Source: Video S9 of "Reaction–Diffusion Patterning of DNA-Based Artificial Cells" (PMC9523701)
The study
The authors build membraneless, cell-sized spherical condensates from cholesterol-bearing four-way DNA junctions. No living cells are filmed. Each junction carries a base strand, a binding site for which freely diffusing DNA "patterning strands" of different lengths compete. Longer strands are designed to be able to displace shorter ones.

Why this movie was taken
It is the large view of condensates exposed to three patterning strands in excess, plus a stop strand. The strands are p1 (16 nt, Alexa 594, red), p6 (30 nt, unlabelled, so dark) and p8 (40 nt, Alexa 488, green). The stop strand has the base sequence and is added in excess to sequester patterning strands left in solution. The text gives its addition as 16 min after exposure; whether the printed clock has the same zero is unsure. Single confocal panel, red and green overlaid. 90 frames; printed clock 2 min 13 s to 8 h 56 min 53 s, averaging about 6 min per frame. Scale bar 20 µm.

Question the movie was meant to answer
How are the red and green signals distributed in the condensates over time when the stop strand is used?

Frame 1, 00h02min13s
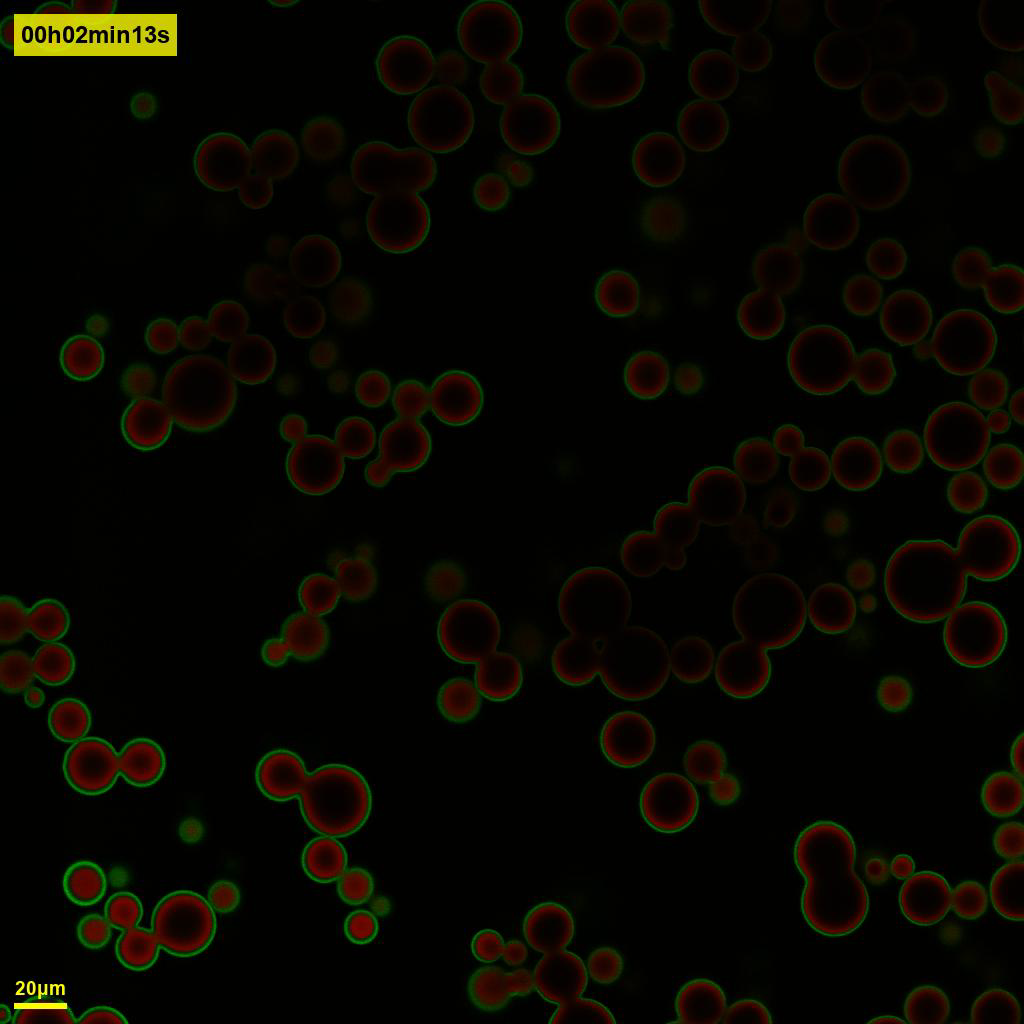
These artificial cells are membraneless condensates of four-way DNA junctions, held together by their hydrophobic cholesterol tags into a porous network. Each junction offers a base strand as a binding site. Patterning strands diffuse in from solution and are captured as they go, so occupancy should spread inward as a front. The short p1 should move fastest, while the longer p6 and then p8 should follow more slowly and take over its sites by strand displacement. With strands in excess, p8 would be expected eventually to win throughout. The experiment asks whether a stop strand, by capturing strands still in solution, can cut off that supply and preserve an intermediate pattern.

At present the reaction is young and fed from the surface. p8 occupies only a thin outer shell, and p1 lies inside it, fading inward. Large condensates still have dark cores, probably sites not yet reached, whereas p1 already extends to the centre of many small ones, as expected for a shorter diffusion path. Unlabelled p6 cannot be seen directly, but may hold sites between the two. p8 shells are stronger in some clusters, possibly reflecting uneven strand supply. Necked doublets suggest incomplete coalescence. Nothing yet shows whether the stop strand is acting.

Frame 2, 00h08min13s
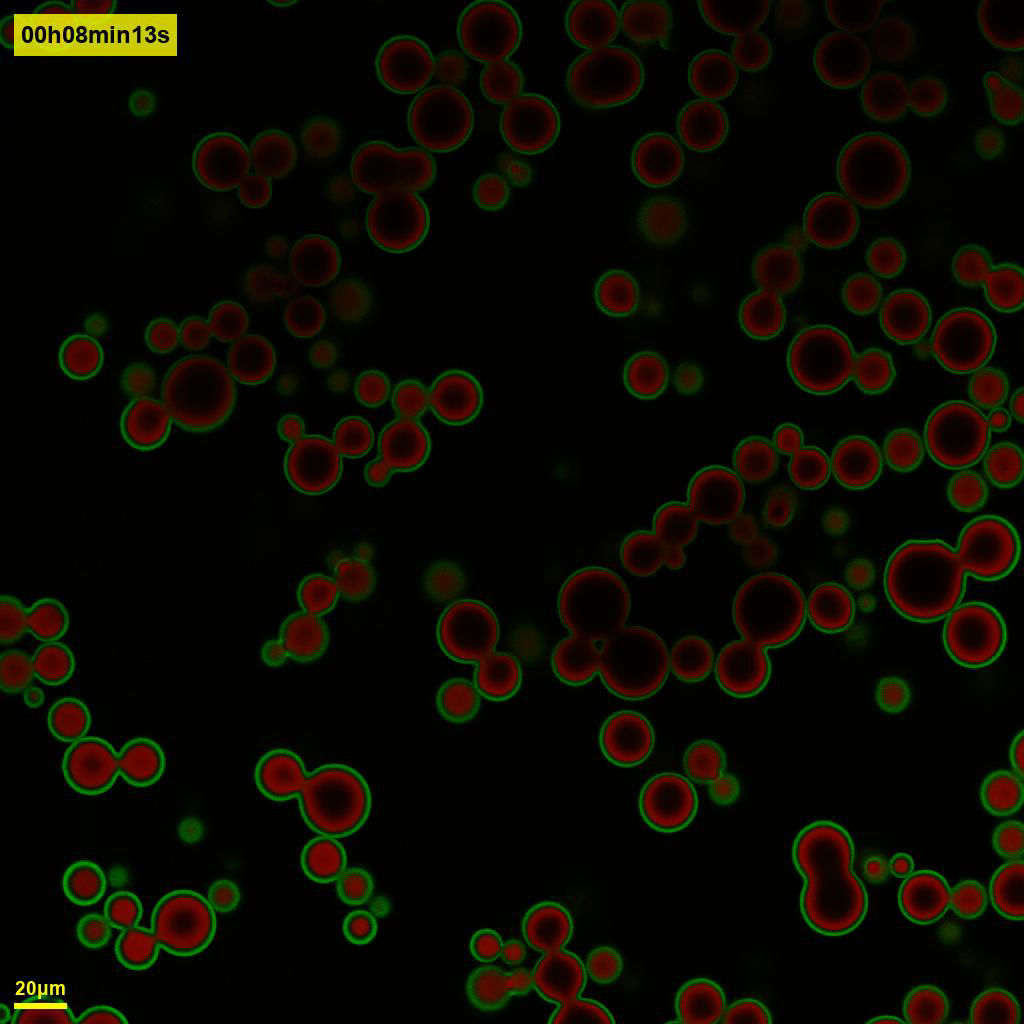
The condensates are still taking up strands from solution, and the fronts have moved inward. p1 now fills more small condensates and reaches deeper into large ones, whose cores stay dark because diffusing p1 is captured by each free site it meets. Behind it, the p8 shell has brightened and thickened, and p1 has withdrawn from the outer edge, as expected if longer strands displace it and the released p1 can rebind farther in.

In many condensates a thin dark ring now separates p8 from p1. This is probably p6 holding sites, though being unlabelled it is inferred; sites emptied of both dyes would look the same.

Large condensates in the crowded central cluster have gained p1 but keep a faint p8 shell, which fits neighbours depleting the local supply. Necked doublets have barely changed shape, so strands move through the network far faster than the junctions rearrange. With both fronts advancing, nothing yet suggests the stop strand is acting.

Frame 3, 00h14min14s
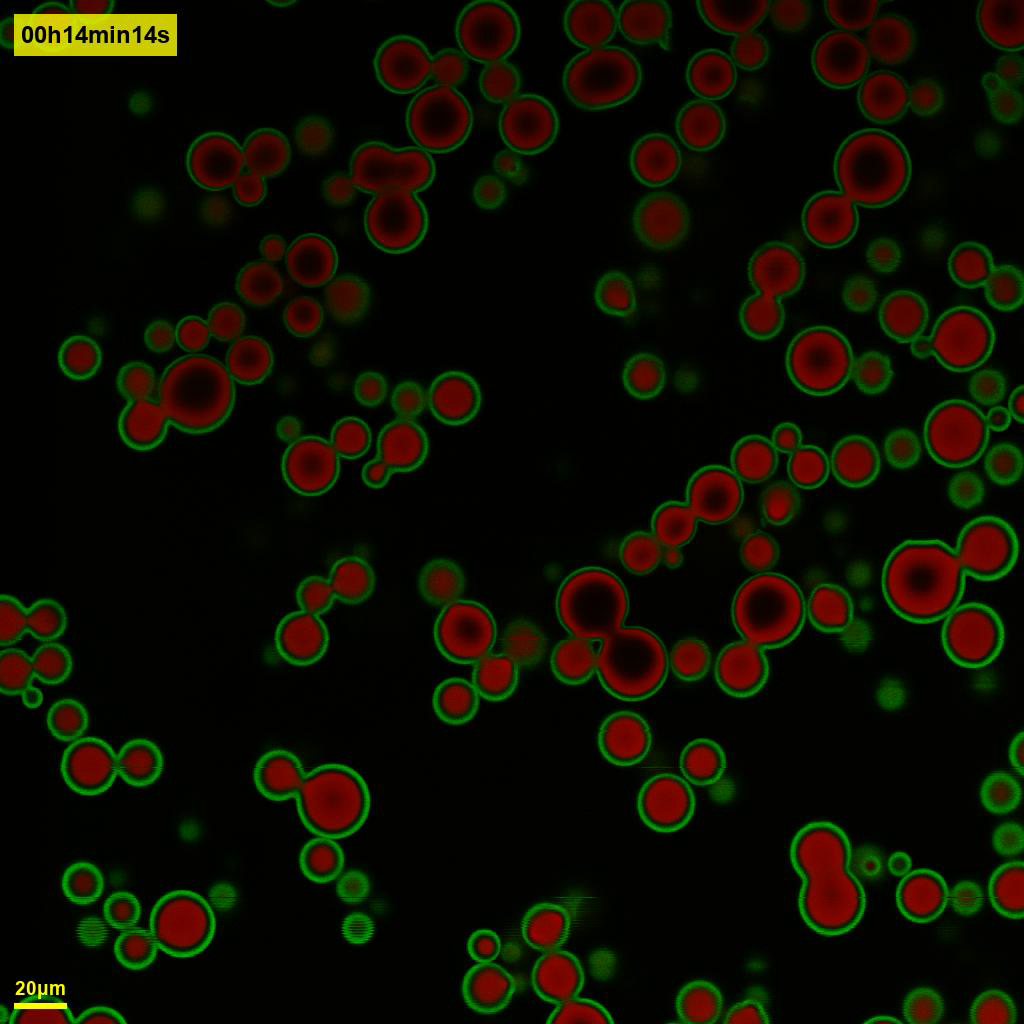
The condensates have passed from filling empty sites to mainly exchanging strands. p1 now reaches the centre of most mid-sized condensates and of the large necked doublet, where it looks nearly uniform. The largest still have dark cores, though these have shrunk, as expected for the longest diffusion path. Path length is not the whole story: in the crowded clusters some condensates about 11 µm in radius still have a weak centre, whereas condensates of the same size in sparser areas are full, so slow local supply has probably delayed filling there.

At the periphery, the p8 shell is thicker and the dark zone beneath it wider, so p1 is being pushed into a smaller, sharply bounded core. This strengthens the reading of the dark zone as p6 displacing p1 ahead of p8. Shells in the crowded central cluster have also strengthened, so supply there was delayed rather than exhausted.

A few of the smallest condensates now show a p8 rim around a dark, p1-free interior. p6 has probably taken over, although focus shifted, and a section above a remaining p1 core would look similar.

p8 is still gaining, so the stop strand has no visible effect yet.

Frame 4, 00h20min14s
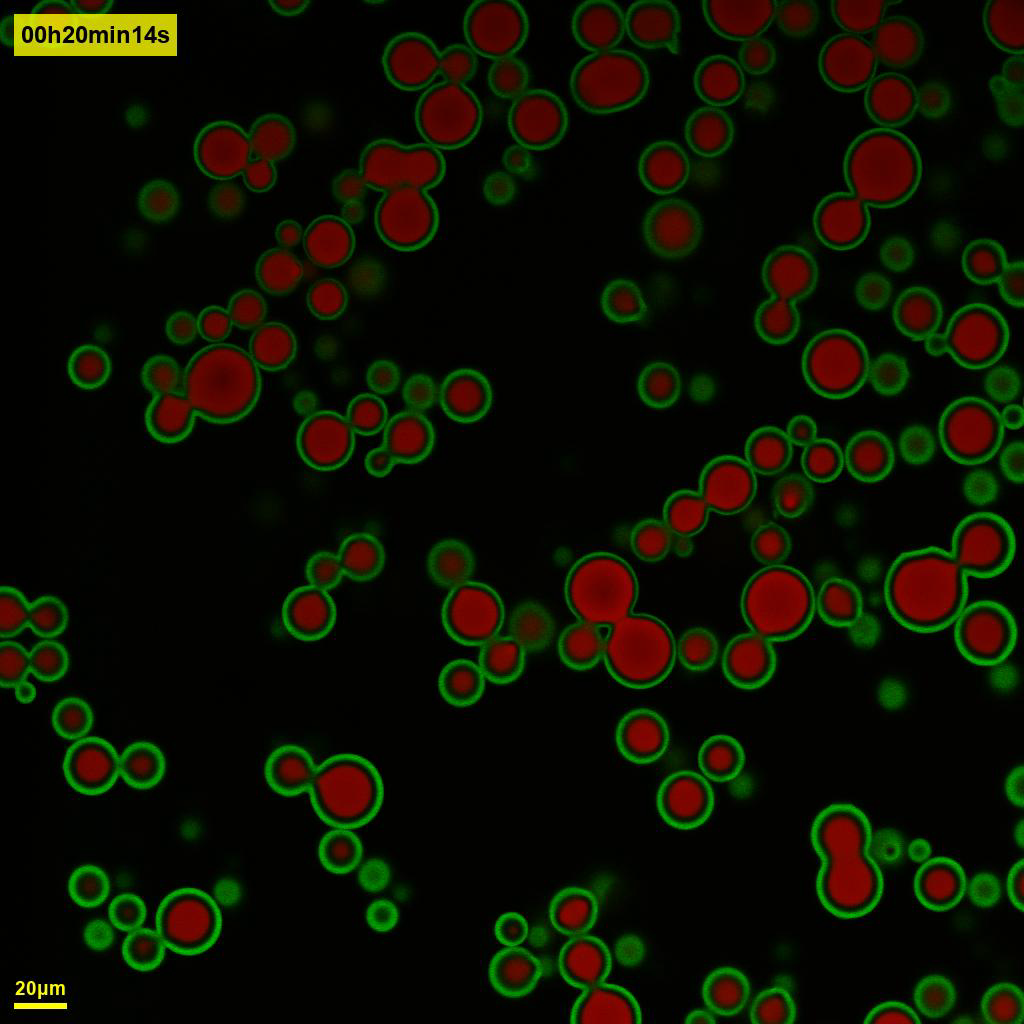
Almost all the empty sites in the condensates have now been claimed: those that had dark cores six minutes ago, the largest and several in crowded clusters, carry p1 to the centre, with only a central dip left in the largest. Filling probably sped up near the end because a shrinking core holds few sites, and p1 displaced from the rim can rebind there.

With few free sites left inside, displaced p1 must increasingly escape to solution. p1 cores have contracted in mid-sized condensates and the necked doublet, and have faded or gone in several of the smallest, where fronts have least distance to travel. In mid-sized condensates of the sparser areas the p1 edge has retreated by about 1.2 µm while the p8 shell has thickened by only about 0.3 µm, so the dark zone has widened, as expected if p6 is advancing faster than p8.

The condensates have also been pushed about 5 µm, by different amounts in different clusters, after moving less than 1 µm in each earlier interval. Adding liquid would do this, so the stop strand probably arrived now, which fits 16 min on this clock. The fronts still advanced, and strands already inside could keep exchanging after the outside supply is cut.

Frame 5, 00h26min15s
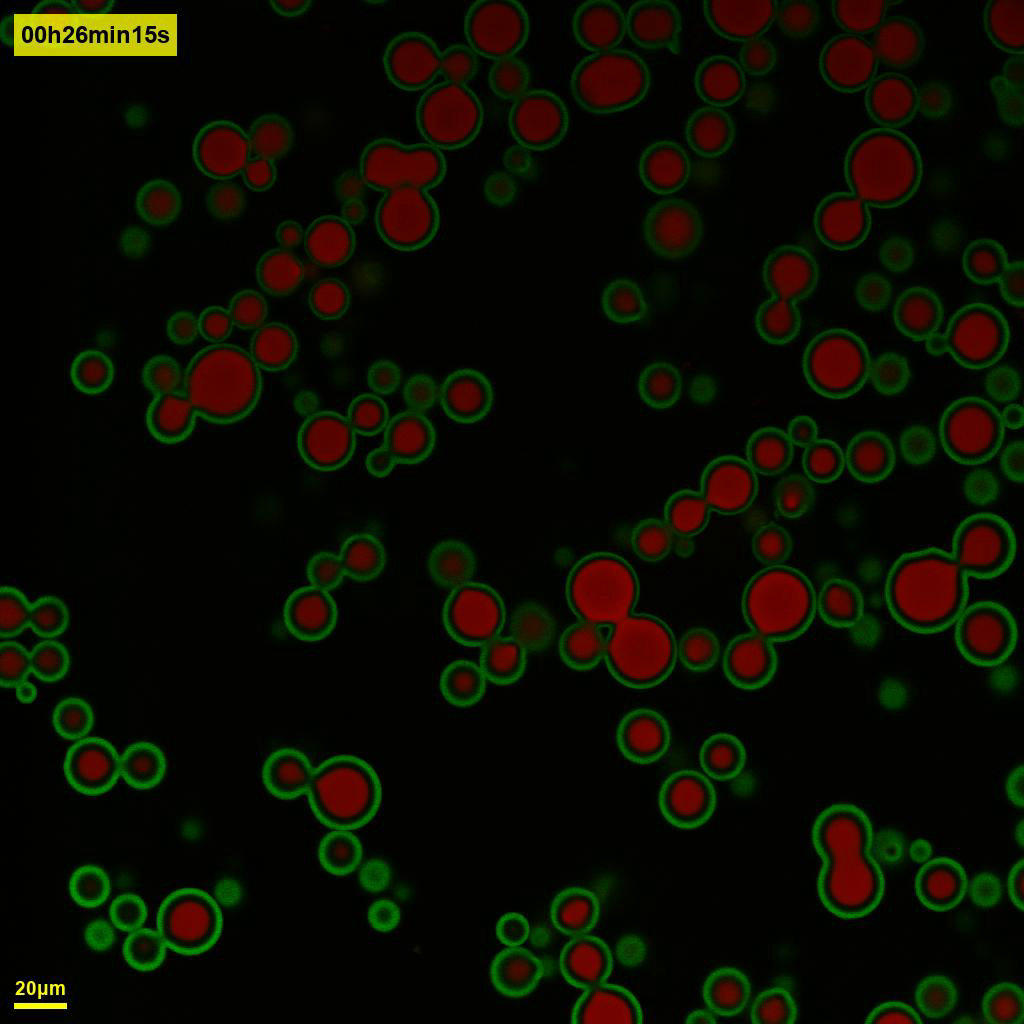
The exchange is slowing, giving the first sign that the supply of strands may have been cut. p1 cores in mid-sized condensates and the necked doublet have shrunk only slightly. The dark zone widened by about 0.1 µm in the largest condensates and 0.4 µm in mid-sized ones of the sparser areas, against about 0.4 and 0.9 µm in the interval before. Some exchange continues: p1 has faded further in several of the smallest condensates, and the central dips in the largest have nearly evened out, as expected if p1 already inside is still redistributing.

The p8 shells have lost roughly 30% of their peak signal, while becoming very slightly broader and softer, with their outer surface in place. If the stop strand is capturing free p8, the rim would no longer be replenished, and p8 not yet firmly bound could spread inward or be lost to solution. p1 in the larger cores fell by only about 10%, so general signal loss cannot be the whole explanation, but bleaching or a detection change specific to p8's dye could contribute. One interval cannot separate stop-strand arrest from fronts slowing as diffusion paths lengthen; stable boundaries later would favour arrest.

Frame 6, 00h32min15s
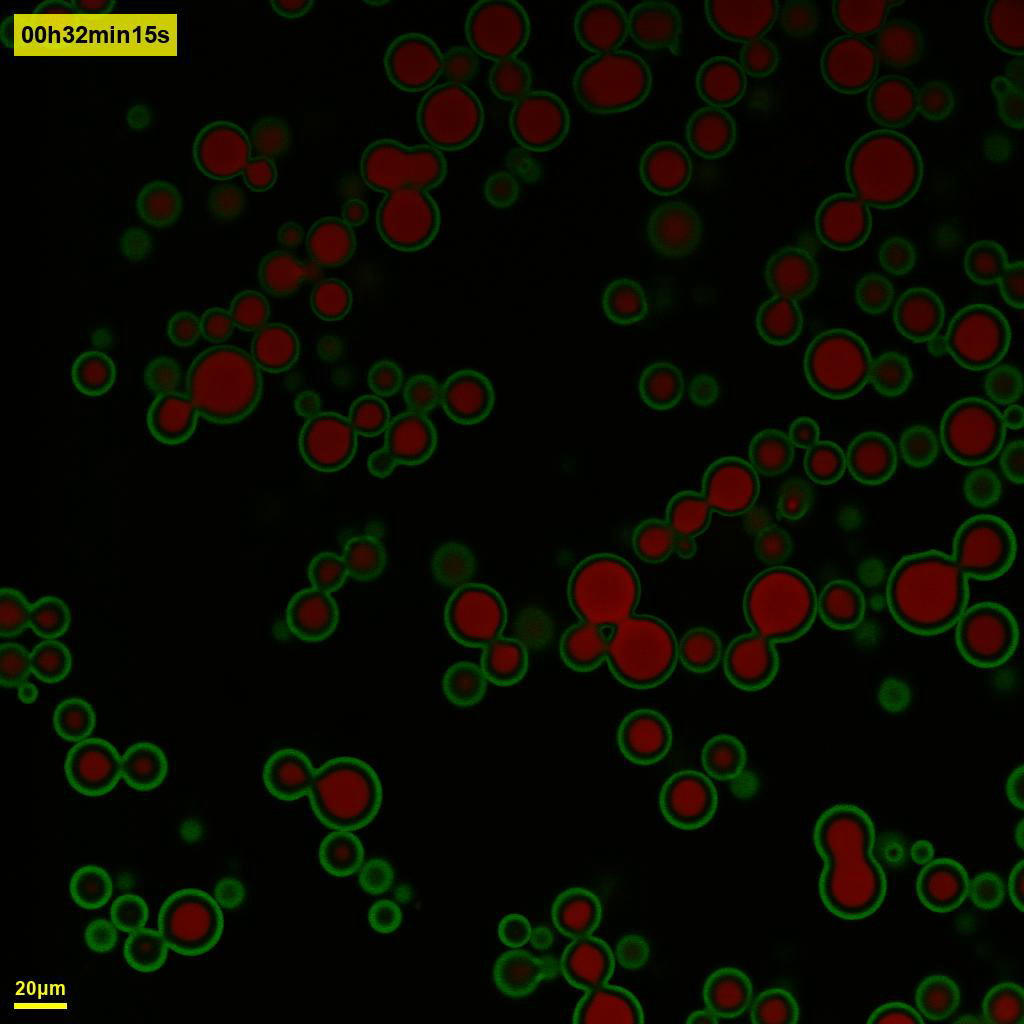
The three-zone pattern is now nearly holding still, which strengthens the case that the stop strand has cut off the supply. In the large condensates and the necked doublet, the p1 cores keep almost the same size, and the dark zone presumed to be p6 is no wider. The p8 shells have not moved inward and have dimmed by a further 10 to 15%, so little fresh p8 seems to be entering. Fronts slowed only by longer diffusion paths should still creep inward, most visibly in small condensates, so near-arrest at several sizes favours lost supply, though six minutes is short.

p1 has also dimmed by about 10 to 15% in the larger cores without their edges retreating. Small condensates do not behave as a group: two of six followed lost about a quarter of their p1, while others held or gained. A slight focus shift probably explains part of this spread, since a few previously blurred small condensates now show a clearer p8 rim, but p6 already inside could still be displacing p1 over short distances in the losers. If bound strands are stable without competitors, the p1 cores should now persist.

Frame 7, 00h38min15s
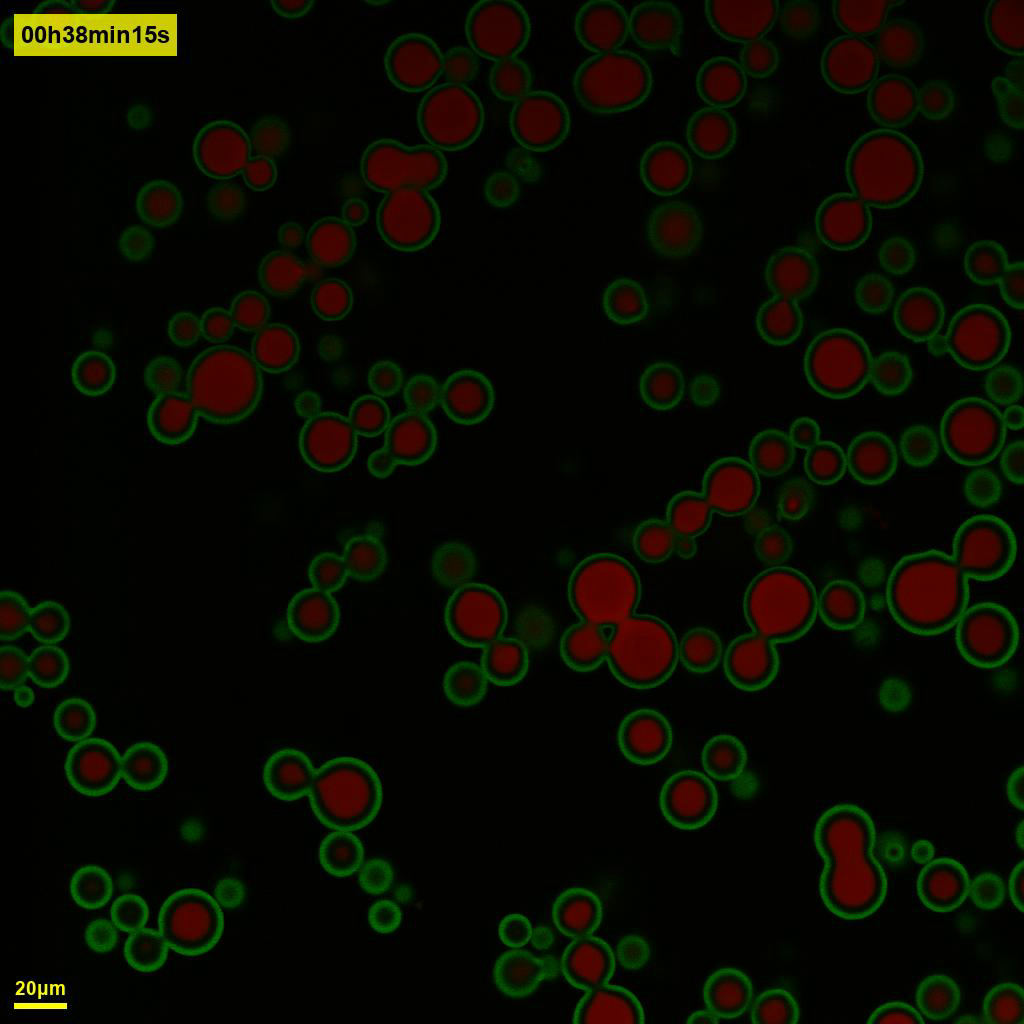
The three-zone pattern has held for another interval, as expected if the stop strand has cut off the outside supply. p1 cores in the large condensates and the necked doublet keep their outlines, the presumed p6 zone is no wider, and the p8 shells have neither advanced nor recovered brightness. Small condensates that still had p1 also retain it. With the shortest diffusion paths, they should change soonest if strands were still arriving, so their stability argues against slow but continuing invasion.

p1 has nevertheless lost another 10 to 20% of its signal, in cores of every size, without their edges retreating, while p8 fell by only about 5%. Displacement by p6 should eat inward from the boundary, so it does not explain this. Bleaching, a detection change, or loss of p1 throughout the core all remain possible.

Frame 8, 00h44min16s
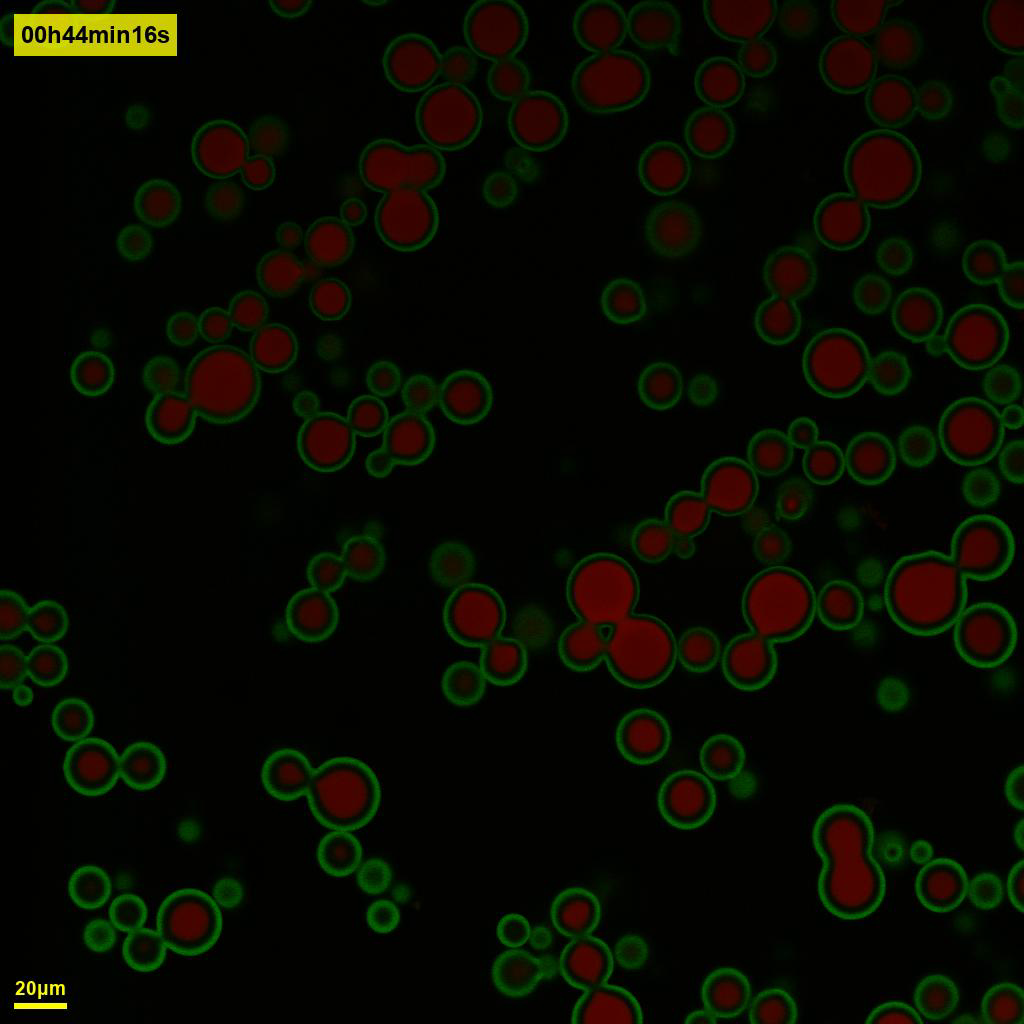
The condensates did not visibly change their pattern over this interval, which extends the arrest to roughly 18 minutes. The p1 cores keep their outlines in large and small condensates, the presumed p6 zone keeps its width, and the p8 shells neither advance nor fade clearly. Even the small condensates with only a faint p1 centre still have it, so the strands inside are probably almost all bound, with few free competitors left to drive further displacement.

The stop strand carries the base sequence, so it could in principle also pull bound strands off the junctions. That should erode p8 from the surface inward, and the intact outer face of the shells gives no sign of it; it appears to act mainly on strands in solution.

p1 lost a further 10% or so, without its edges retreating. That does not fit displacement from the boundary, but bleaching and loss throughout the core both remain possible.

